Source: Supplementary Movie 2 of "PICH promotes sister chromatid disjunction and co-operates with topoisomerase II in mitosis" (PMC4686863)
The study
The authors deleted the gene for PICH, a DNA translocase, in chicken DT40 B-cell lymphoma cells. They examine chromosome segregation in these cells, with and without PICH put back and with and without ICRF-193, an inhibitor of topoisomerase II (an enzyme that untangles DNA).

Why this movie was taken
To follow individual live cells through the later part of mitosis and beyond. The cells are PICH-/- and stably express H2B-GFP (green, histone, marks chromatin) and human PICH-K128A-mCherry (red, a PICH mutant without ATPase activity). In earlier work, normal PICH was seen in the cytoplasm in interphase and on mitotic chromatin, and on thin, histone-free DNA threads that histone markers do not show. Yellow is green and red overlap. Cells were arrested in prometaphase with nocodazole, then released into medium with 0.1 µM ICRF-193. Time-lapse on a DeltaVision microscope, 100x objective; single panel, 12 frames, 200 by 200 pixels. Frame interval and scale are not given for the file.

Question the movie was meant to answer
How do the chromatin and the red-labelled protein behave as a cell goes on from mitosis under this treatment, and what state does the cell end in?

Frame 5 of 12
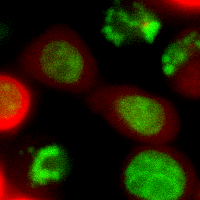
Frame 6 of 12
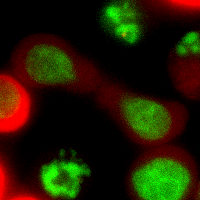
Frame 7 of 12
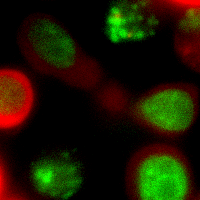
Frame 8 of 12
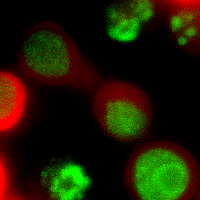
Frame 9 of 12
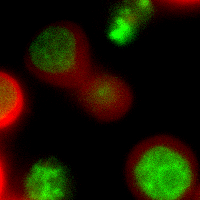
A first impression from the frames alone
Cytokinesis is lost very late, after the daughters have nearly parted as early-G1 cells. Seen: the nuclei are already round and decondensed and PICH-K128A is mainly cytoplasmic when the daughters stretch far apart on a faint, narrow neck (frames 5-7). They then recoil (8), the contact broadens (9) and the cytoplasm looks continuous (10). Known: unresolved chromatin can destabilise intercellular bridges in other cells. Inference: the bridge, not furrow ingression, may be the weak step, and it may never have matured into a stable midbody. Alternatives are a bridge that stayed wide open out of focus, or re-fusion of separated cells, which is less likely. Frame interval and z-depth are unknown, so the lifetime of the bridge cannot be stated.

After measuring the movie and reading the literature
Nearly separated sister cells merge back into one
After dividing almost completely and rebuilding round nuclei, two sister cells with poorly untangled DNA pull far apart while still touching at a neck, then slide back together into one cell with two nuclei.

What cannot be tested comes first. No membrane, midbody or tubulin marker, z-stack or control movie is available, so neither an open channel before frame 9 nor the maturity of the bridge can be shown. The one usable test, the red profile across the neck, failed to discriminate: two unrelated cells that merely touch give the same dip and width as the daughters.

The event itself is real, in one cell. By frames 5-7 the daughters have round, growing nuclei and are leaving mitosis: PICH-K128A comes off chromatin, is evenly spread in frames 5-6 and clearly cytoplasmic from frame 7. The nuclei part to about 18.7 µm at frame 7 while the red contact stays 3-4 µm wide. The pair recoils and the contact opens to 3.9, 5.7 and 9.2 µm in frames 9-11. At frame 12 two nuclei share one smooth outline. The first reader missed a nucleus-free bulb between two constrictions at frame 7. A neck of 3 µm is faint but not midbody-thin, which speaks against calling it a mature bridge.

It repeats in Movie 1, from PICH-/- cells without the mutant protein: 2 of 2 divisions that can be followed furrow, sit as two round cells with a visible boundary for three to four frames, then become single binucleate cells. Two other divisions there cannot be followed. Neither followed cell shows the dramatic stretching, so that may be peculiar to this cell. With the main cell, 3 of 3 followed divisions regress late, in fields chosen to show binucleation; this is not a frequency.

The best reading is late regression of an unsevered connection in cells with unresolved DNA links. A wide-open bridge out of focus is the main rival and differs partly in degree; re-fusion is unlikely but not excluded. That ingression nearly succeeds is seen. That the DNA thread causes the later failure is inferred, since no thread is visible after frames 3-4.

The source paper contains this. Fig. 5d is this very cell, including the stretched and binucleate stages, and the Fig. 10 model draws furrowed, necked daughters with round nuclei turning binucleate. The text speaks of UFBs persisting to telophase and of furrow regression. Only frames 7-11 are left out. The printed times cannot be right for evenly spaced frames: frame 8 would be 35 min and is not merged, so no duration should be quoted.

The behaviour is also known elsewhere: NIP45-deficient cells under SUMO inhibition stay bridged before coalescing, and chromatin bridges in epithelial cells cause regression hours after normal ingression. One weak lead remains: 8 of 10 nuclear outlines point towards the sister, 2 point away, which cell elongation explains equally well.

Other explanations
1. A wide-open bridge out of focus (about 12%). For: widefield plane, nucleus B leaves focus at frame 9, the neck is at least 3 µm wide. Against: stretch to 18.7 µm with two constrictions at frame 7; dark boundary lines between round daughters in Movie 1. Differs from the best explanation partly in degree.
2. Abscission then re-fusion (about 5%). For: the frame 8 intensity step; sealed-looking Movie 1 daughters. Against: touching strangers in these fields do not fuse; the pair is never seen apart. Not formally excluded.
3. Two cells overlapping in projection at frame 12 (about 3%). Against: smooth common outline with red brightest between nuclei; single-outline binucleates in Movie 1 transmitted light.
4. Splice or identity swap (unlikely): frame-to-frame green correlation 0.56-0.73 without an outlier, neighbours continuous. Uneven sampling remains possible.

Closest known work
Nearest: PMC10497417 (passages read). NIP45-KO cells under SUMO inhibition, with UFBs attributed to catenanes, "typically initiated cytokinesis but remained connected by a visible intercellular bridge for an extended amount of time before coalescing into a binucleated cell". Same event and similar DNA link; differs in HeLa cells and lesion. It postdates the source.
PMC3343085 (2012, passages read): chromatin bridges do not alter furrow ingression time (about 13 min), and regression to binucleates follows at 4.6-12 h. Same reading that ingression is not the weak step; bulky bridges, human epithelial cells, much later.
PMC12217976 (passages read): furrow regression from persistent bridges described as established (cites Steigemann 2009); siPICH delays abscission.
PMC8160109 (passages read): review; MsrB2 loss destabilises the canal.
PMC5192180 (passages read): abscission failure gives binucleates.
PMC7049109: tried, not in the open collection.
Left as new: only the large stretch, bulb and recoil in a single DT40 cell.

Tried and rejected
- Red continuity along the neck as proof of an open channel: unrelated touching cells give the same dip and width.
- My earlier 2.4 µm neck width at frame 7: wrong place, corrected to about 3.3 µm.
- Frame 8 intensity step as proof of sealed compartments: thickness and focus uncontrolled.
- Green in the neck as a chromatin test: black level clipped.
- Bridge lifetime in minutes: labels and frame count disagree.
- Nuclear mask of B at frame 9: out of focus.
- Correlation as a clock for missing frames: too variable.
- A non-regressing division in Movie 1 as internal control: none can be followed to an outcome.
- DT40-specific literature search: nothing relevant.

